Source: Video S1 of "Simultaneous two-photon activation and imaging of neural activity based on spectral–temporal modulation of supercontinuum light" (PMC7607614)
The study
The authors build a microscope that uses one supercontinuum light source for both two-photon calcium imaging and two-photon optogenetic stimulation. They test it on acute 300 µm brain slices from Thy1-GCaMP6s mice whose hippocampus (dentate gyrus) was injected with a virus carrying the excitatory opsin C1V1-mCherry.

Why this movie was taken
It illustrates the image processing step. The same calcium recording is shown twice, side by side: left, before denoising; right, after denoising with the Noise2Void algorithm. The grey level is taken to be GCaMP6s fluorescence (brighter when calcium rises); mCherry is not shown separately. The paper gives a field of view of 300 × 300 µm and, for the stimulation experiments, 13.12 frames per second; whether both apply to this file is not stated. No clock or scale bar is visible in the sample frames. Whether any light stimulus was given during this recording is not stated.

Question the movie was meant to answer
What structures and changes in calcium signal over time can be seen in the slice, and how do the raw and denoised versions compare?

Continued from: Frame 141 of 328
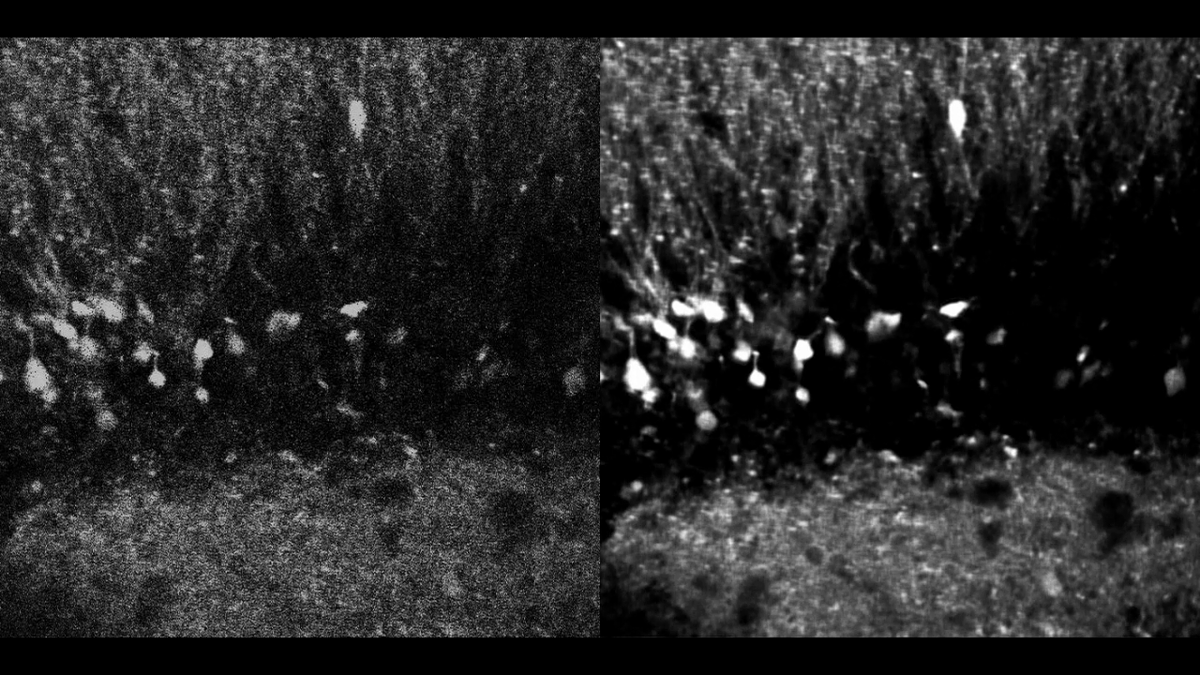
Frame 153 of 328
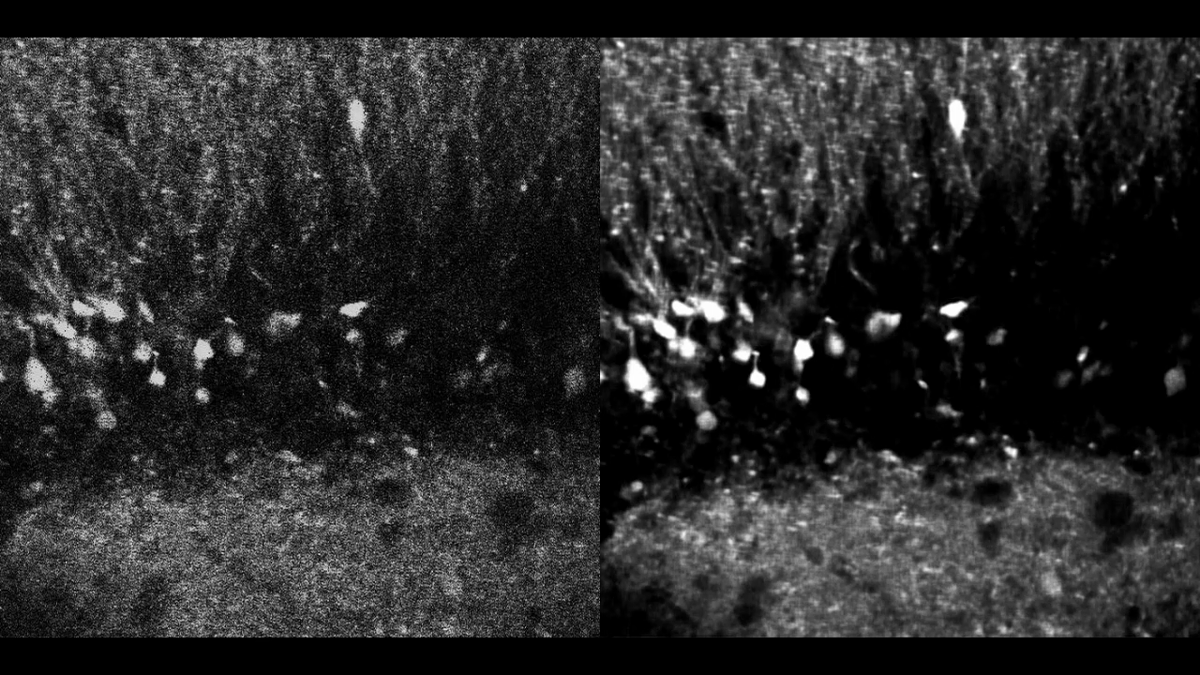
The patch beside the largest bright soma goes on brightening slowly, by a third in the denoised version though only slightly in the raw image, over another 0.9 s at the paper's frame rate. The steady creep still suggests calcium accumulating gradually, or slow movement through the focal plane, rather than a burst of spikes.

The other labelled neurons show no new somatic transient. The small soma beside the bright elongated cell remains raised, stretching its plateau to about 9 s, and the bright somata next to it stay level. The short process on the hilar side of the elongated cell and the curved process at the inner molecular layer keep the same brightness within noise, so neither shows calcium entering or clearing.

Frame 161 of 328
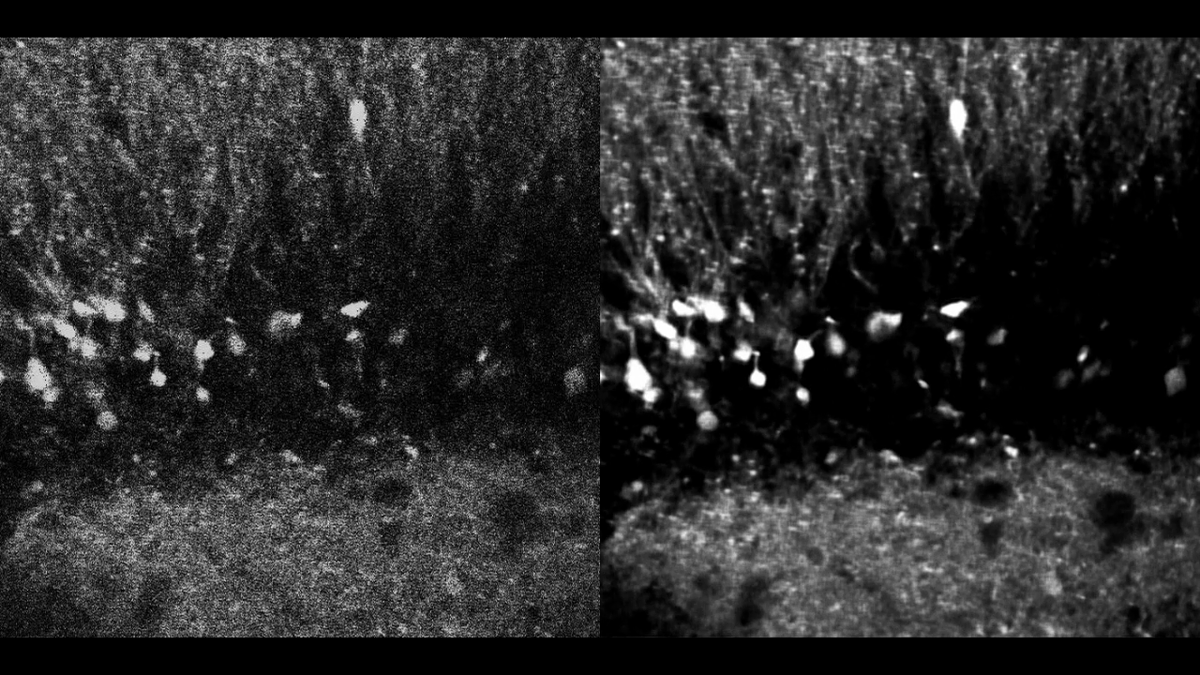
The patch beside the largest bright soma brightens faster, gaining about a quarter in the raw image over roughly 0.6 s at the paper's frame rate. It now reads as a dim soma about 9 µm across, if the stated field of view applies, and the rise is plain in both versions. Sustained calcium entry could produce it; slow axial movement of this corner of the slice remains possible, as the chronically bright cell beside it is clipped and cannot serve as a focus check.

The small soma beside the bright elongated cell stays up, so its plateau is now close to 10 s. The tissue shifts sideways here by about as much as it did when that soma first appeared, roughly 0.3 µm, yet the soma's signal does not change. That makes it less likely that a small movement brought it into view, and favours calcium. The dendrites, chronically bright somata and hilar felt flicker together in the raw image, again unlike cell-by-cell calcium signalling.

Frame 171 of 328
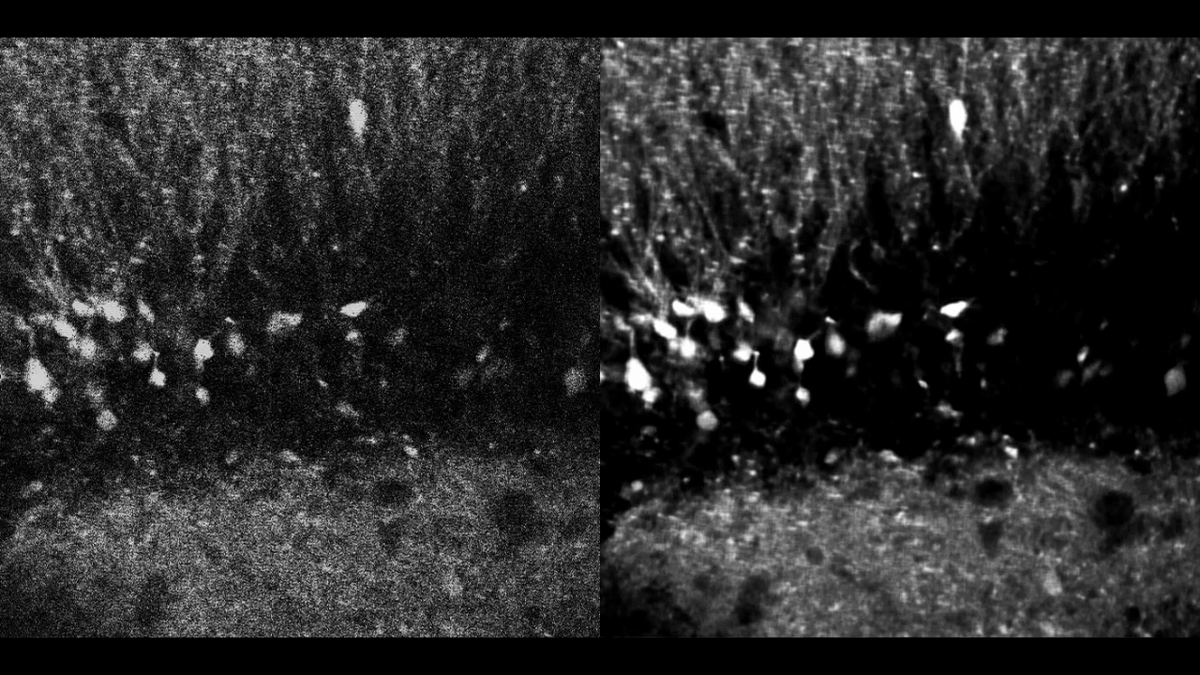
The soma-sized patch beside the largest bright cell keeps brightening and is now about twice its starting signal in the raw image, after more than 3 s of continuous rise at the paper's frame rate. Spikes at a steady rate, or failing calcium clearance, could fill a cell this gradually; slow drift into focus would look similar.

The small soma beside the bright elongated cell remains visible in both versions, more than 10 s after its onset and a little below its maximum. A single short burst cannot explain it, given that the dim oval cell recovered within seconds. Low-rate spiking or impaired calcium clearance remain possible.

The dendrites and hilar felt stay level relative to the somata, giving no sign of a synchronous volley of input or a spreading wave. The slight dimming of the raw image affects all compartments, unlike calcium falling in particular cells. The fine grain of the denoised movie is shared between neighbouring frames whereas raw grain is not, so the denoised signal probably blends over about two frames and should not be used to time fast events.

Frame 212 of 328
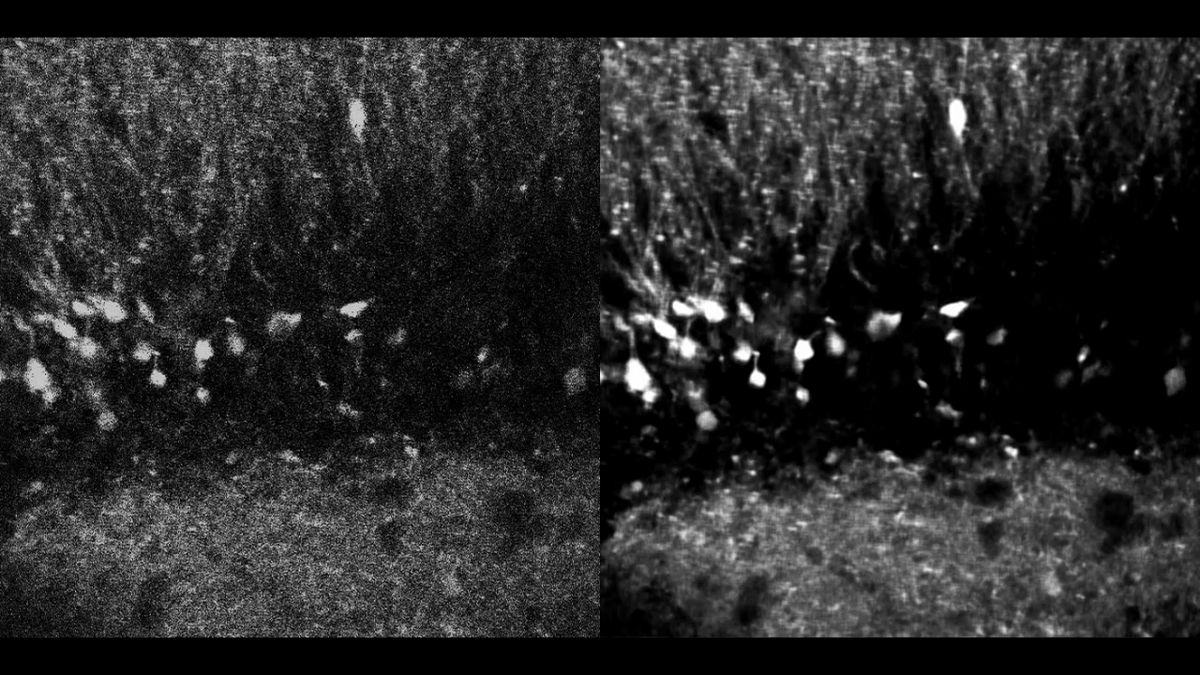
The soma-sized patch beside the largest bright cell completes its rise and levels off near three times its starting signal, after a climb of about 6 s at the paper's frame rate. A second cell has thus moved slowly to a raised level. Sustained firing or calcium overload in a stressed slice neuron could do this, as could slow axial drift of this corner of the tissue.

Not all changes go the same way. The small body wedged among the bright somata of the same cluster, which climbed early in the movie, now dims by nearly a tenth. Opposite slow changes in close neighbours could mean that each handles calcium differently, but they are also what a gentle tilt of the tissue through the focal plane would give.

The small soma beside the bright elongated cell stays level, now some 13 to 14 s after it appeared, resembling a new baseline more than a response. The curved inner molecular layer process and the spindle-shaped cell do not change beyond noise, although the latter is too bright to reveal a rise. Dendrites and hilar felt show no coordinated activity over these 3.1 s.

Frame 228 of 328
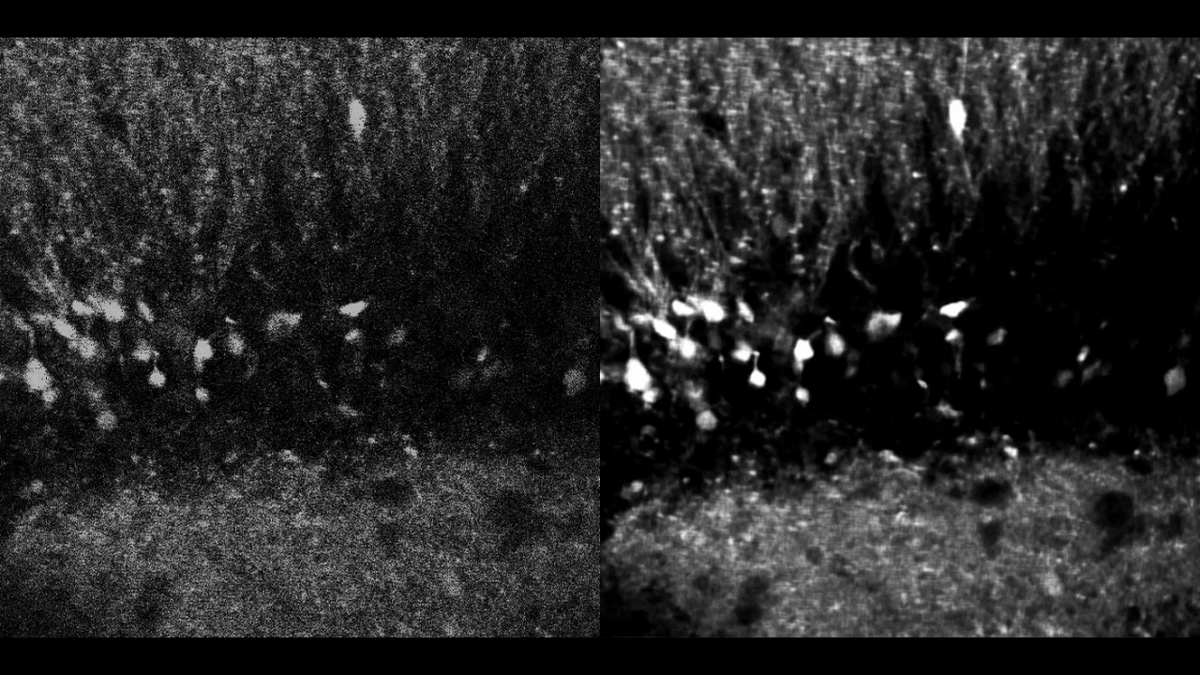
The labelled neurons keep steady calcium levels for about another 1.2 s at the paper's frame rate, and no soma starts a transient. This is long enough for a GCaMP6s response to a strong burst to rise, so the unsaturated cells probably fired little or not at all, though single spikes could pass unseen. Both persistently raised cells hold: the small soma beside the bright elongated cell, more than 14 s after it appeared, and the dim soma beside the largest bright cell, now on its plateau. Neither fluctuates in a way that would point to ongoing bursts.

Dendrites and hilar felt show no shared rise. In the raw image the brightest somata end as an equally flat but lower grey, while their denoised counterparts hold level. Separate cells clearing calcium would not fall together to one value; this looks like signal clipped first and then rescaled, so activity in those cells may be unreadable here rather than absent.

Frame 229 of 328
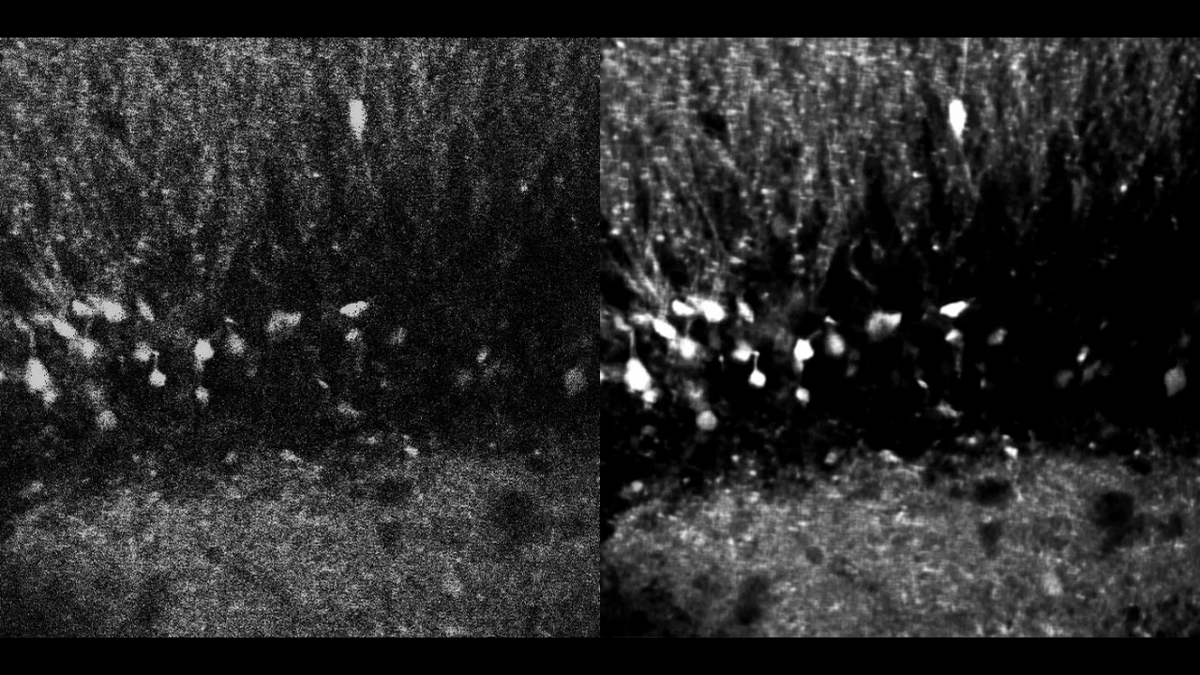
The labelled neurons show no calcium change that stands clear of noise across this single frame, about 76 ms at the paper's frame rate. A strong burst beginning now would have only started to brighten GCaMP6s, so this brief steadiness says little about whether any cell has just fired. The small soma beside the bright elongated cell keeps its raised signal in both versions, and no neighbour joins it.

In the raw image the brightest somata step up together to one flat, slightly lighter grey, while their denoised counterparts hold level. Even neurons driven by the same input would differ in spike number, calcium load and indicator content, so they should not reach an identical value. The step reverses the shared fall noted at frame 228, which strengthens the reading that clipped signal is being rescaled from frame to frame rather than calcium rising across the population.

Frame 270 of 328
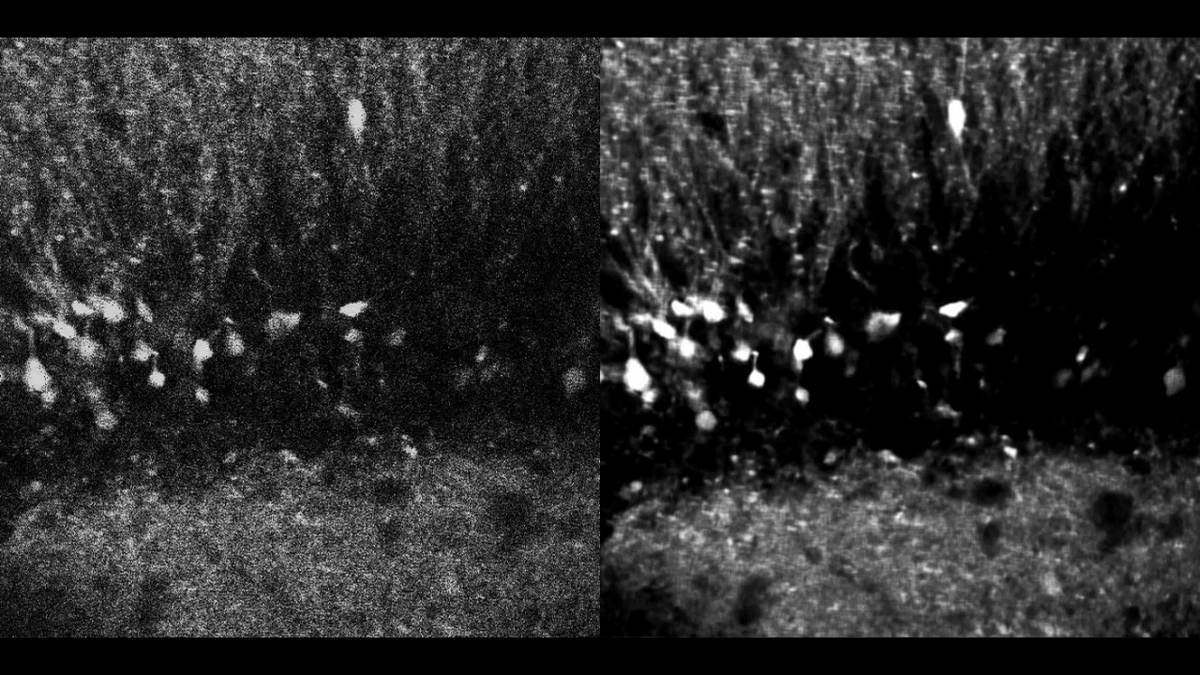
The two persistently raised cells keep their calcium signal for about another 3.1 s at the paper's frame rate: the small soma beside the bright elongated cell, about 18 s after it appeared, and the dim soma beside the largest bright cell, which has slipped only slightly. So flat a signal fits a lasting change of baseline, through steady firing or poor clearance, better than irregular bursts. Meanwhile the small wedged body in the dense cluster dims by about a tenth and a thin process on the hilar side of the cluster becomes faintly brighter, slow changes that slight tissue drift could also explain, since the tissue is now creeping sideways.

In other work, GCaMP6s stays out of the nucleus in healthy Thy1 lines (PMC4177405), while neurons filled with GCaMP in slices are linked to injury and do not join evoked activity (PMC11232372). The brightest somata are clipped and cannot be judged, but two dimmer ones that are not clipped, at the hilar edge of the cluster and at the far end of the layer, look filled to the centre with no dark nucleus. They may be calcium-loaded, injured cells, although blur in depth could hide a small nucleus. Dendrites and hilar felt show no coordinated activity.

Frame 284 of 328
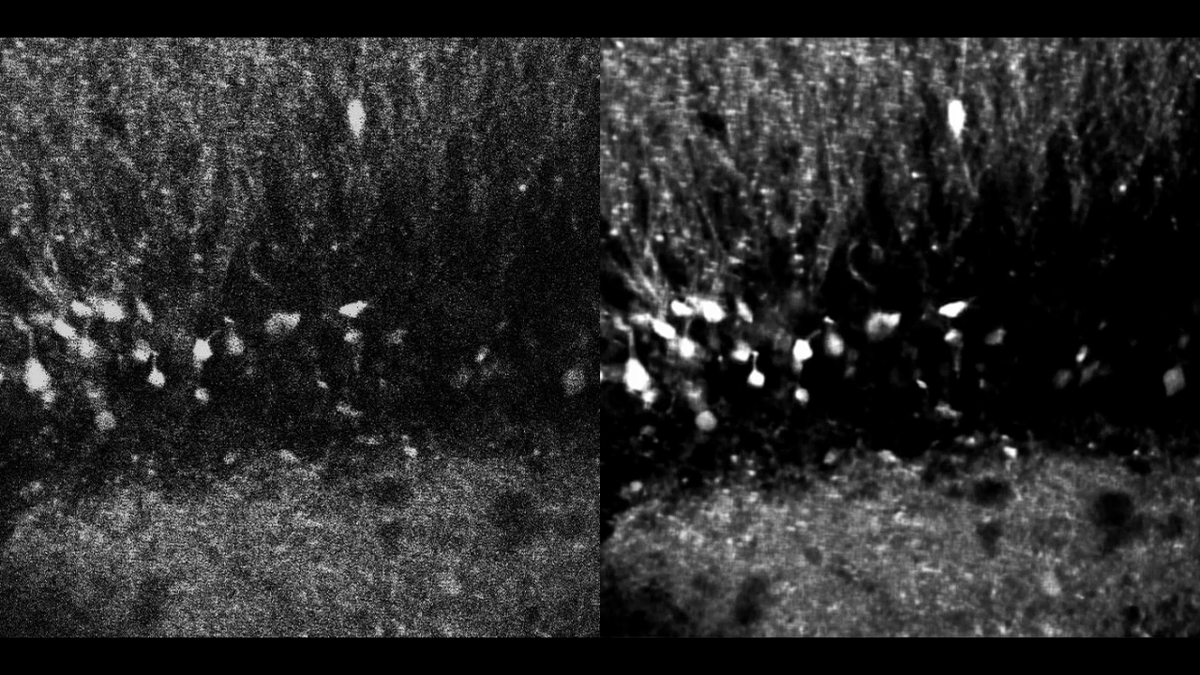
The labelled neurons stay at steady calcium levels for about another 1.1 s at the paper's frame rate, and no soma starts a transient. The small soma beside the bright elongated cell remains raised, now about 19 s after it appeared, and the dim soma beside the largest bright cell also holds its plateau, so neither adds evidence of ongoing bursts.

The thin process on the hilar side of the dense cluster brightens a little further, in both versions. Local calcium entry could do this, but the change is gradual, no identifiable soma rises with it, and the tissue is still creeping sideways by a fraction of a micrometre, so slight focus drift is at least as likely. The curved process at the inner molecular layer is unchanged. Dendrites and hilar felt show no coordinated rise, which gives no sign of a strong shared input, although weak synaptic input that fails to trigger spikes could leave GCaMP6s unchanged at this noise level.

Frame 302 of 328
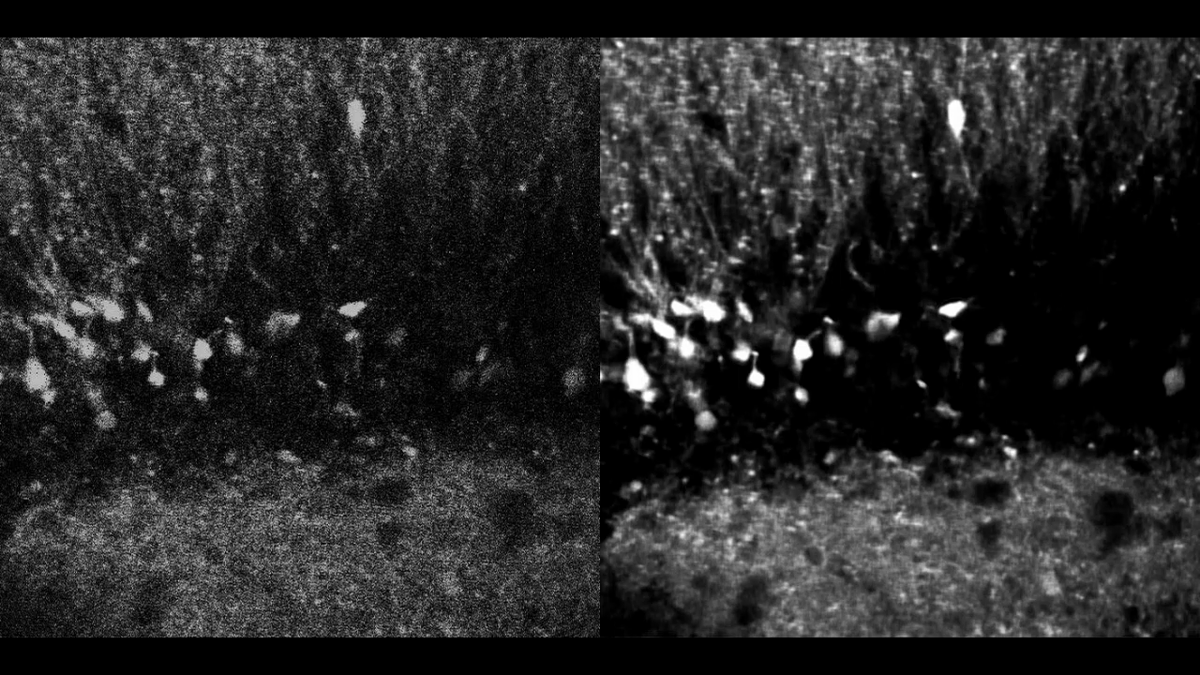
The labelled neurons keep their calcium steady for about another 1.4 s at the paper's frame rate, and no soma starts a transient. That is long enough for a strong burst to brighten GCaMP6s in an unclipped cell, so the dimmer somata at least probably stayed quiet or fired only a few undetected spikes. The small soma beside the bright elongated cell is still visible in both versions, about 20 s after it appeared, and the dim soma beside the largest bright cell stays well above its starting level.

The thin process on the hilar side of the dense cluster loses part of its recent brightness. With no somatic partner and no sharp onset, this slow rise and fall is as likely to be a neurite passing through the focal plane as calcium entering and leaving it. By the end the raw somata, dendrites and hilar felt have all dimmed together, with the brightest cells again one flat grey, but their denoised counterparts hold level; this is more likely rescaling than calcium clearance across the population.

